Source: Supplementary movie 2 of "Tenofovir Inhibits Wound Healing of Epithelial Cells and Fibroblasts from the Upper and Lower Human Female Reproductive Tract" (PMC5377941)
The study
The authors grow primary epithelial cells and fibroblasts from the endometrium, endocervix and ectocervix of women undergoing hysterectomy, scratch the confluent layer with a pipette tip, and test how the anti-HIV drugs tenofovir (TFV) and tenofovir alafenamide (TAF) affect what follows.

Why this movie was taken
It is the untreated control, to be compared with a matching movie of TFV-treated (1 mg/ml) cells. It shows endometrial epithelial cells in a 96-well plate, placed in an IncuCyte Zoom imager immediately after scratching and filmed with a 10X objective. The images are greyscale with no fluorescent marker described. Single panel; the clock at lower right gives day and hours:minutes, from day 0, 0:00 to day 1, 0:00. The methods say one image every 2 h, but about 25 distinct frames over 24 h suggests about 1 h, so rely on the clock. No scale bar is given.

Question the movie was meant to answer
What do untreated endometrial epithelial cells and the scratched area do during the 24 h after the scratch?

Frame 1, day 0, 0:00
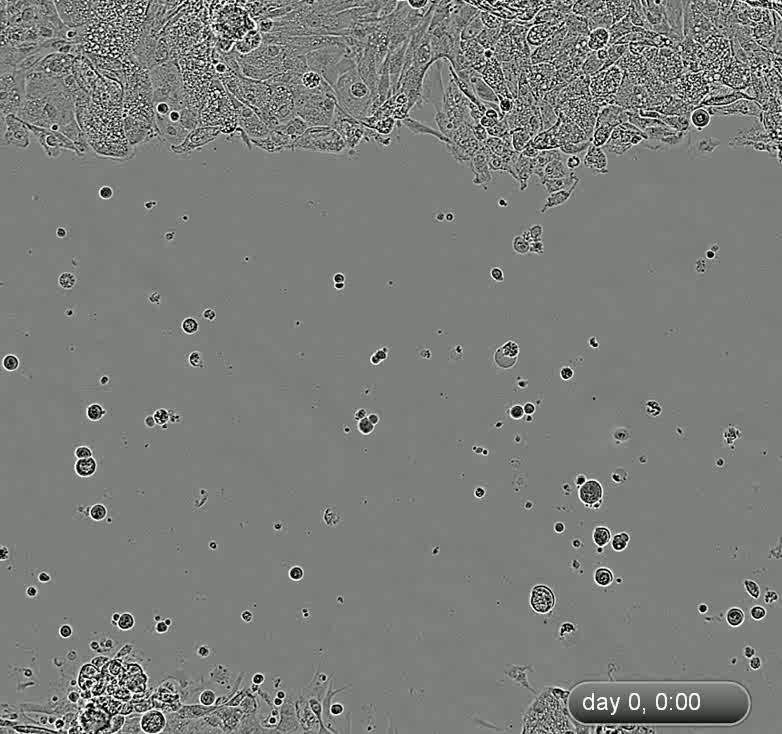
These are primary endometrial epithelial cells, which in the uterus line the cavity as a continuous barrier and repeatedly re-cover its surface after menstruation. In such sheets, junctions couple neighbours mechanically and contact with them restrains movement. Work on other epithelia shows that a scratch removes that restraint: edge cells extend Rac- and Arp2/3-driven lamellipodia, grip the substrate through integrins and pull the followers along, with proliferation usually contributing later. This untreated control asks how far and how fast the cells do this unaided, the baseline against which TFV will be judged.

Right now the sheet has just been torn. One margin is a broad, dense layer of mostly polygonal, granular cells mixed with some flatter, elongated ones, which could be stretched epithelium or a few stromal cells; without a marker I can't tell. Its edge is ragged, with a tongue of cells projecting into the gap, and few cells there show broad, fan-shaped lamellipodia, so the outline mainly records where the tip cut. The opposite margin is visible only as patches, including a clump of rounded cells. Between them the floor is bare except for scattered round cells and fragments, probably dislodged by the scratch; some are blebbed or shrunken, suggesting injury, but others may be alive and able to reattach.

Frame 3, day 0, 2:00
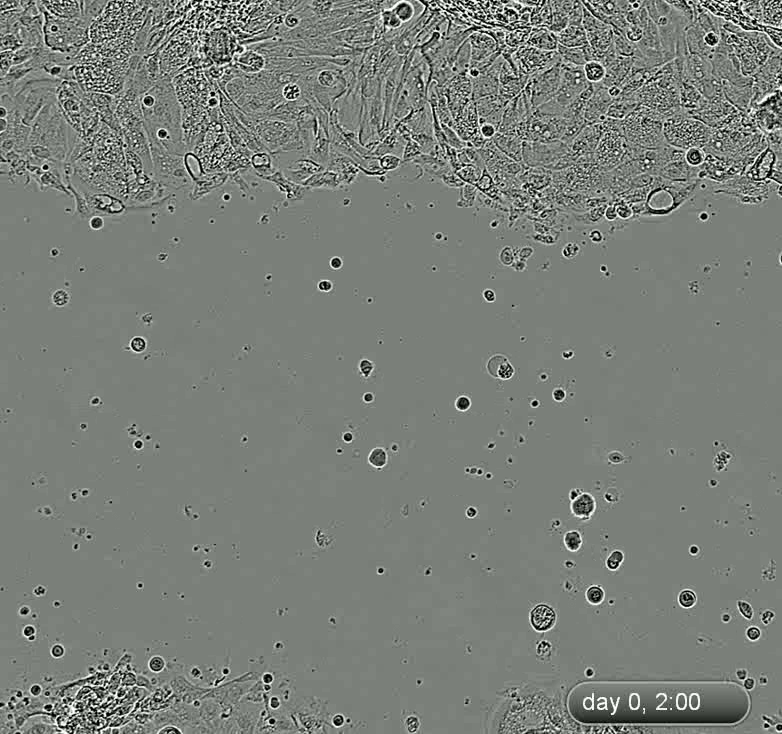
Within two hours the epithelium has begun closing the wound as a connected sheet. Measured against debris stuck to the floor, which allows for slight field drift, the dense margin has advanced along much of its length, most where the cut left a recess beside the cell tongue. The tongue itself gained little, so the front is evening out rather than following leader cells. Cells have become broader and flatter behind the recess, and thin, smooth rims edge parts of the front, probably lamellipodia. This is too early for much help from division, so spreading and crawling of existing cells, led by actin protrusion, best explain it.

The opposite margin is responding too: its granular patch has widened into the gap, and the rounded clump looks flatter. Round, clear, dark-rimmed spaces have appeared near the dense edge; they could be vacuoles or gaps trapped between cells. Some loose round cells have gone, and none clearly reattaches. Most of the floor remains bare.

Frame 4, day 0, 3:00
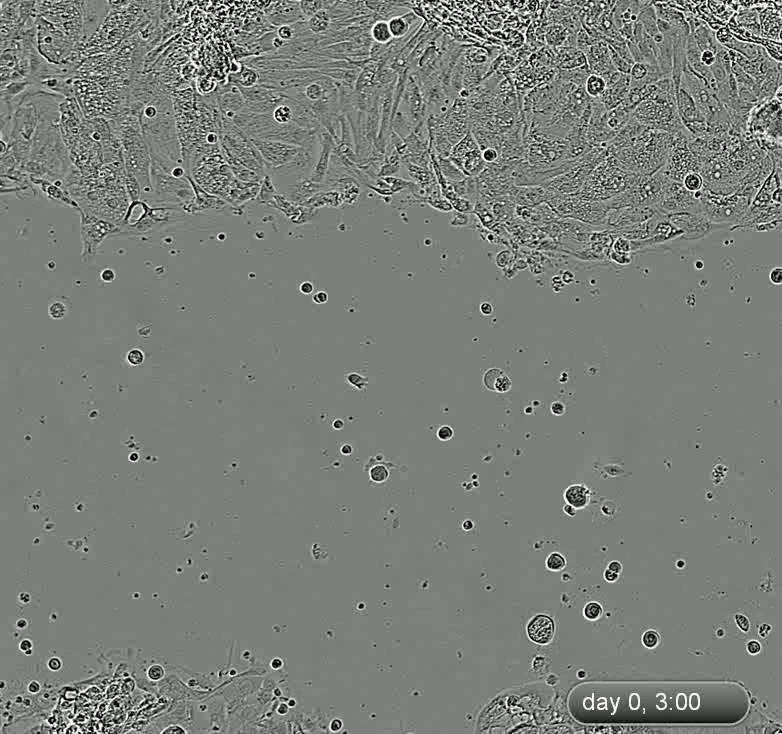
The epithelium keeps advancing as a joined sheet, and the pull now seems to reach behind the edge. After allowing for field drift, using debris on the floor, most of the front has gained ground. Round cells resting on the sheet several rows back have moved toward the wound too, so the followers are probably being drawn along through their junctions, or are crawling themselves.

The large clear space at the dense edge has gone, and flattened cells with a smooth, stretched margin lie there instead. That fits a gap sealing or a vacuole emptying. A thin veil, probably lamellipodial, spans the front near the other end. The tongue has met a small clump of loose cells, which shifted slightly toward it, perhaps pulled by contact.

Across the wound, the formerly rounded clump is clearly spreading into a flat patch. A few isolated cells show faint fringes or irregular outlines, possibly early reattachment, but most remain round. The wound is still wide open.

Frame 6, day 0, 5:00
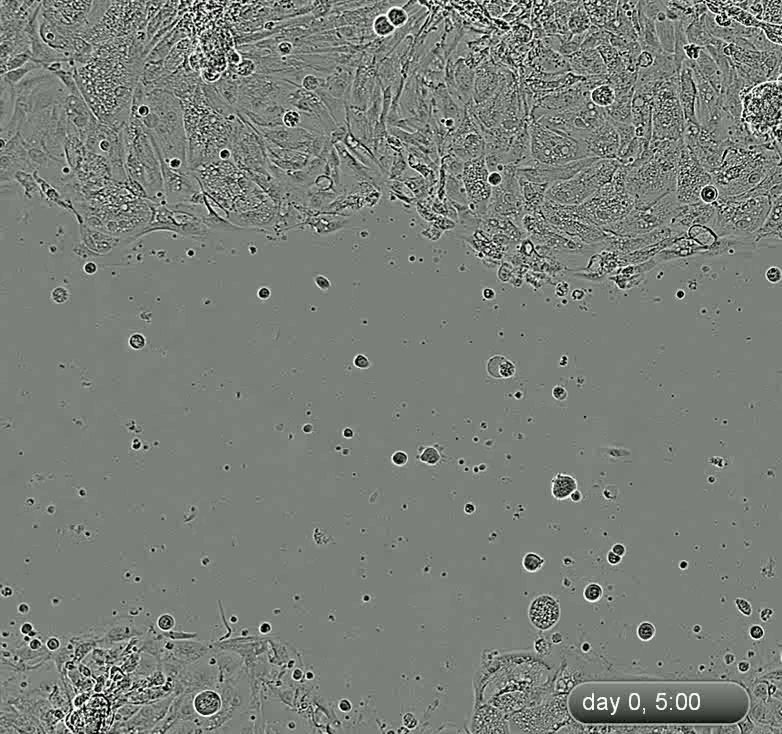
The wound is closing by stretching as well as by sliding. Once field drift is subtracted, the dense margin has advanced again, and round cells riding on the sheet near the front have moved toward the wound much farther than a pair well behind it. That gradient suggests that front cells lead and followers are drawn out, making existing cells flatter and broader. I see no clear division.

The recess beside the tongue is now bordered by smooth, arched cell edges, suggesting tension, perhaps from an actin cable, though unlabelled images can't show one. Farther along, a clear, dark-rimmed space formed at the front within an hour and became oval, so gaps or vacuoles recur as the edge moves.

Opposite, a granular epithelial patch is also expanding with a smooth border. Among the loose cells, an irregular one has rounded up and others have wandered without spreading, weakening my earlier suggestion of reattachment.

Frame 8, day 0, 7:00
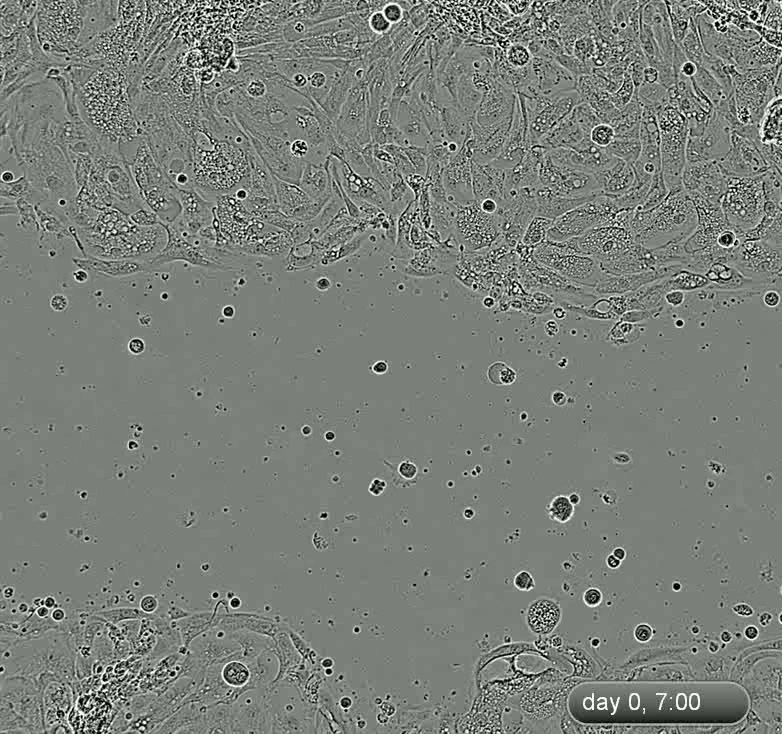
The dense margin is now sliding as a deep, cohesive sheet. After subtracting field drift, a large round cell resting many rows back moves about as far as the nearby front, so recruitment reaches deeper than before. A pair still farther back barely moves, leaving the cells between them to stretch. At the tip of the bulging margin, a granular cell has pushed just ahead of its neighbours, perhaps as an emerging leader.

Across the wound, the epithelium also advances, and elongated cells line its arched edge, consistent with tension along the border. In one patch, a gap opens behind the rim within an hour, then strands cross it; probably pulling outpaced spreading or weakened junctions there. The oval clear space at the dense front has become two smaller ones, still vacuole or gap.

One loose cell has grown a spiky, flattened fringe over two hours, reviving the case for reattachment, while its neighbour has become lobed, possibly blebbing. Most of the floor is still bare.

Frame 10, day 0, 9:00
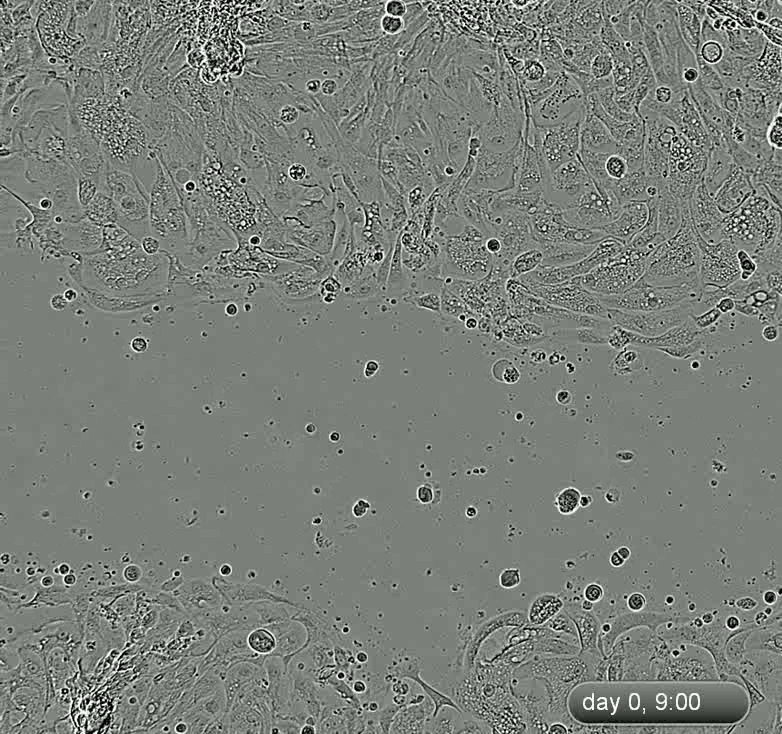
Both epithelial margins are now driving closure, narrowing the bare floor by nearly a fifth in two hours. Against debris on the floor, the dense front keeps pace along most of its length, and round cells riding a few rows back travel about as far as the edge while those deeper lag, so followers are still being drawn out. The granular cell that led at the bulge has been caught up by a spreading neighbour, so it looks less like a true leader. Cells behind that front lie elongated along the margin, probably from tension along the edge.

Across the wound, a round cell carried inside the sheet moves both forward and sideways, toward the neighbouring patch. A branched cell now stretches into the gap between the patches, and strands and cell bodies partly fill the earlier tear, although arched, clear spaces remain nearby.

The fringed loose cell has lost its spikes and shifted, keeping only a pale veil: its attachment was unstable, or it has begun crawling.

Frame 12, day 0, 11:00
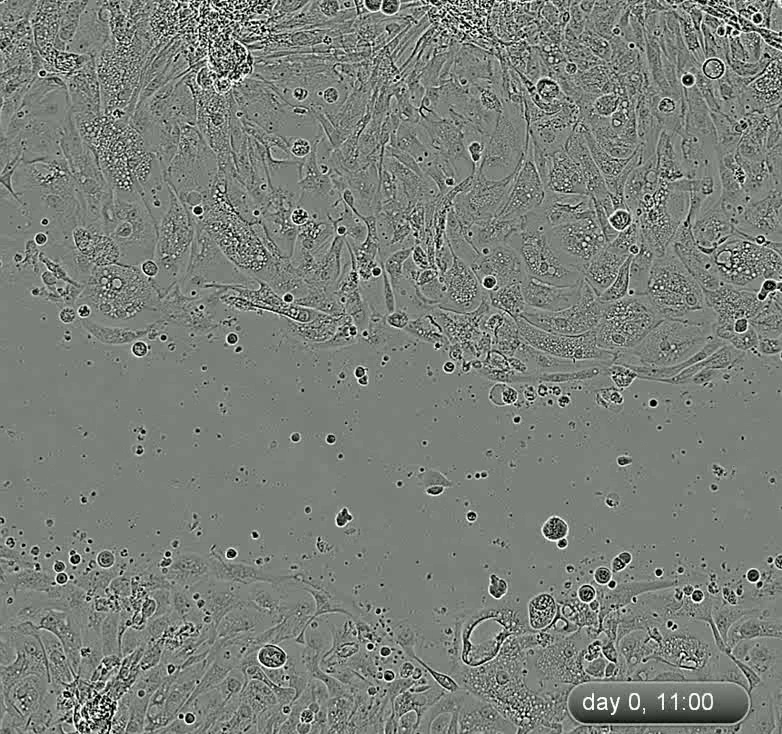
The epithelium keeps closing at a steady pace: both margins advance, narrowing the bare floor by roughly another fifth. Behind the bulging front, cells that were stretched parallel to the edge are now broader and more polygonal, while long, thin cells still line the margin. Followers are probably spreading forward as a tensed front row, perhaps cable-bearing, moves ahead. One round cell riding several rows back travels farther than the front itself, so it may be moving on its own rather than simply being carried. The front also sweeps loose clumps ahead of it.

Across the wound, the clear space behind the edge has become a rounded, dark-rimmed opening, consistent with tension around a gap. The carried round cell there has slipped slightly back while its margin advances, so it is a poor tracer of sheet motion.

The loose cell with the pale veil has flattened into a fan and shifted toward the dense margin, now strongly supporting attachment and crawling. Other loose cells stay round or lobed.

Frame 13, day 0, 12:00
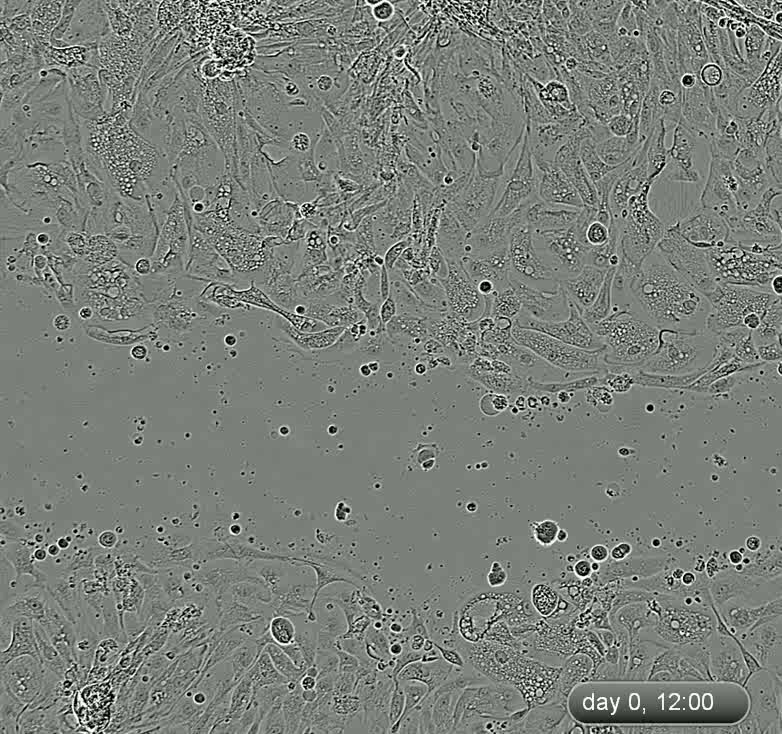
Closure continues from both margins at about the same pace, and the strain of pulling now shows deeper in the dense sheet. Against fixed floor debris, the bulging front has advanced with its row of elongated cells intact. Small particles a short distance ahead of the visible edge moved almost as far as the front; a lamellipodium too thin to resolve may be pushing them, though fluid movement could also contribute.

Behind that front, a sharp, curved border has appeared between neighbouring cells, and farther back narrowed, dark-edged cells border a larger smooth space. Junctions may be parting locally under tension, although the smooth areas could instead be very thin, spread lamellae.

Across the wound, granular material now breaks up the rounded opening and its clear interior looks smaller, suggesting that neighbours are beginning to fill it. The fan-shaped loose cell has moved toward the dense margin again but is more compact. A large round cell has sprouted a spiky fringe on one side and shifted past its small, stationary neighbour, probably starting to attach.

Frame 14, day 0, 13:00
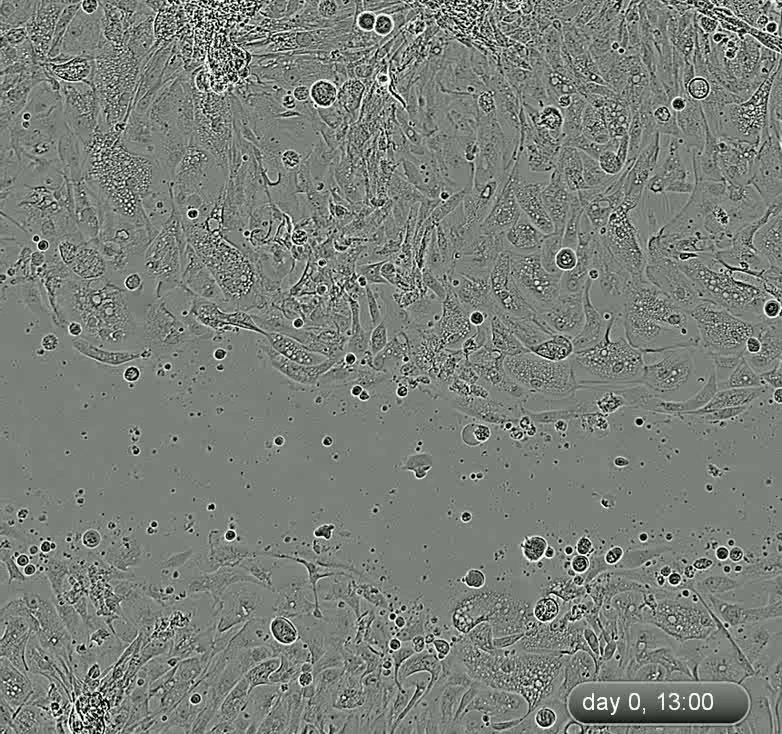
The wound keeps narrowing from both sides, and the bulging front now shows how the cells share the pull. Allowing for field drift, its elongated front row has moved ahead while the smooth zone behind it has widened, crossed by straight, taut-looking lines. That zone looks like thin lamella spread between front and followers rather than a tear, but this is a guess. One granular follower has broadened into a polygon. Another has advanced trailing a thin, dark tail, as expected when a cell's rear releases late. Beside them, an elongated cell has contracted within an hour into a compact, bright-edged oval, either losing adhesion or rounding for mitosis; I see no division yet.

Across the wound, an angular cell now protrudes at the margin, and the opening in the patch looks smaller again, supporting gap filling. The fan-shaped loose cell has spread a smooth veil again with little net movement, so its spreading seems to come and go.

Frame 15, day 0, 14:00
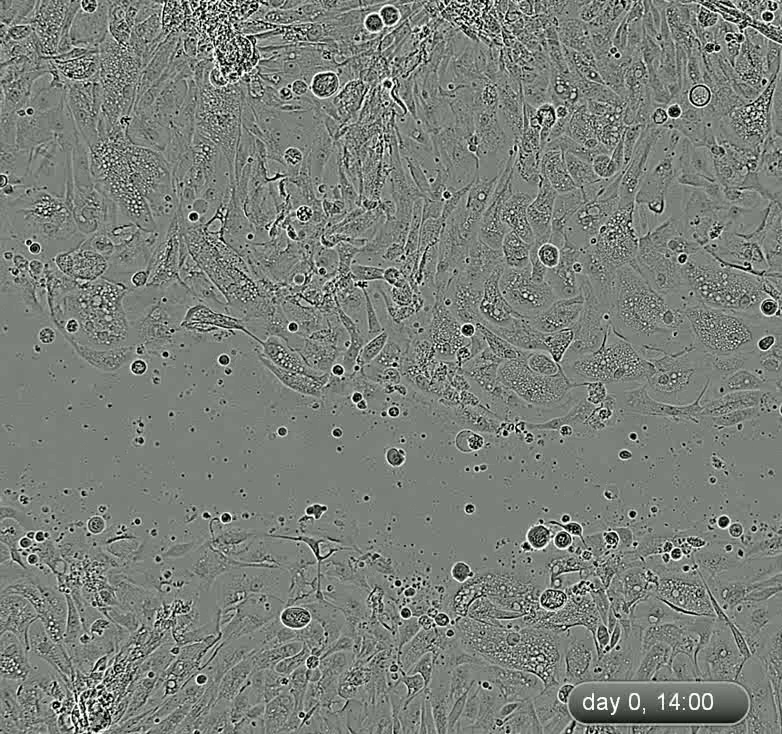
Both epithelial margins keep converging at a similar pace after correction for field drift, and the dense front is remodelling as it moves. The taut-looking lines across the smooth zone have given way to a curved, smooth border around a granular cell, beside a tapered front cell. This fits spreading and reshaping of a thin lamella, probably with some relaxation of tension, rather than a widening tear. Nearby, the compact oval has moved toward the wound and looks flatter and less bright-edged, still as one body. That weakens the idea of mitotic rounding, though identity over an hour is not certain.

Opposite, the granular patch and the branched cell have both advanced, so closure remains two-sided.

Loose cells adhere unevenly. The fan-shaped cell has lost its veil, rounded up and shifted sideways along the wound, while the large cell's spiky fringe has mostly gone. One formerly round neighbour near the margin now bears thin processes at both ends, probably through new attachment.

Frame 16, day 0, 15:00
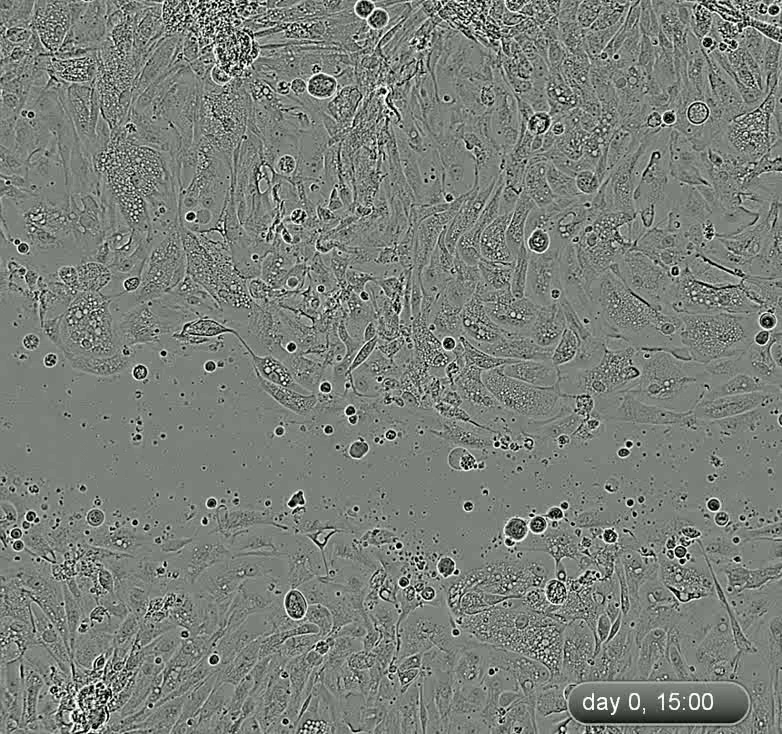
The sheet keeps closing from both sides, and the flattening of cells behind the dense front now looks active. Relative to floor debris, the bulging front and the particles just ahead of it have advanced again. The compact oval has apparently become a longer, thinner cell fitted against its granular neighbour. If this is the same cell, it rounded briefly and respread as one body, probably through temporary loss of adhesion, which argues against mitosis. The tapered, dark-edged cell beside it has become broader and paler, consistent with respreading or relaxed tension.

Across the wound, a granular cell has spread to the edge behind the loose cluster, and the branched cell has moved forward while its long side arm has shortened.

The neighbour with processes at both ends has rounded up, so its attachment, if real, was brief. The whole trio has shifted sideways and slightly toward the gap, perhaps nudged by the spreading cell or by fluid. These loose cells still contribute little to closure.

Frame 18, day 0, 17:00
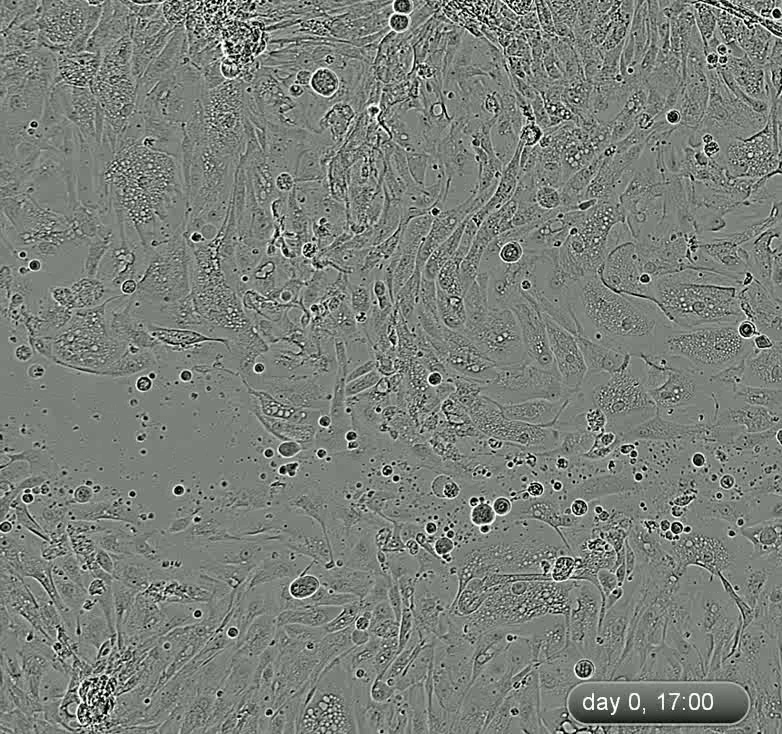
The two epithelial margins are now nearing each other opposite the bulging front, where only a narrow strip crowded with debris remains. Closure is uneven: toward the other end of the wound, a lobe led by a rounded granular cell has gained little and still faces broad bare floor. Its edge has sharpened into a dark arc, suggesting tension or slower protrusion there. Cells several rows behind the bulge have also begun to slide along the wound toward that wider floor, so the sheet is turning as well as advancing.

Across the wound, the branched cell has become a fan with a long trailing process, and a granular cell near the loose trio has taken a similar shape. Both look like polarised crawlers whose rears release late. A very thin cell now lies in the strip; I can't confirm it touches the dense front.

The dense sheet is still straining internally. A process linking two front cells has thinned or broken as the forward cell advanced, and a dark line behind the bulge lengthened, then parted, probably as a stretched border or fold gave way. The cells around it stay together, so the sheet tolerates local release.

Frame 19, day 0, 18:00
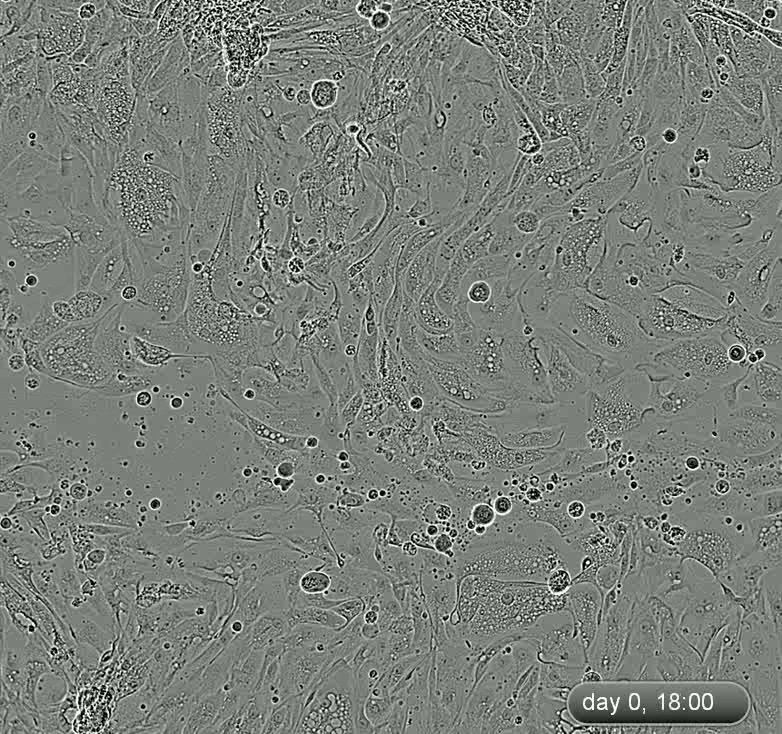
The epithelium is still closing the wound, and behind the bulging front its cells keep flowing in a curve, along the wound as well as forward. Judged against specks stuck to the floor, both sides move: cells of the opposite margin creep toward the gap, while the dense sheet comes to meet them. Granular cells near the dense front advance more than twice as far as those several rows back, and many also slide along the wound toward the wider gap. The cells between have become longer and bent, one granular cell into a crescent, probably because junctions hold neighbours together while they move at different speeds, shearing and stretching the sheet. A large round cell resting there travels farther than its neighbours, so it overstates the flow.

The lagging lobe has now gained ground and carries loose cells ahead of it. Its sharp arc persists, so any tension there is not stopping advance. The debris-crowded strip is narrower, but I can't confirm that the two margins have joined. I see no clear division.

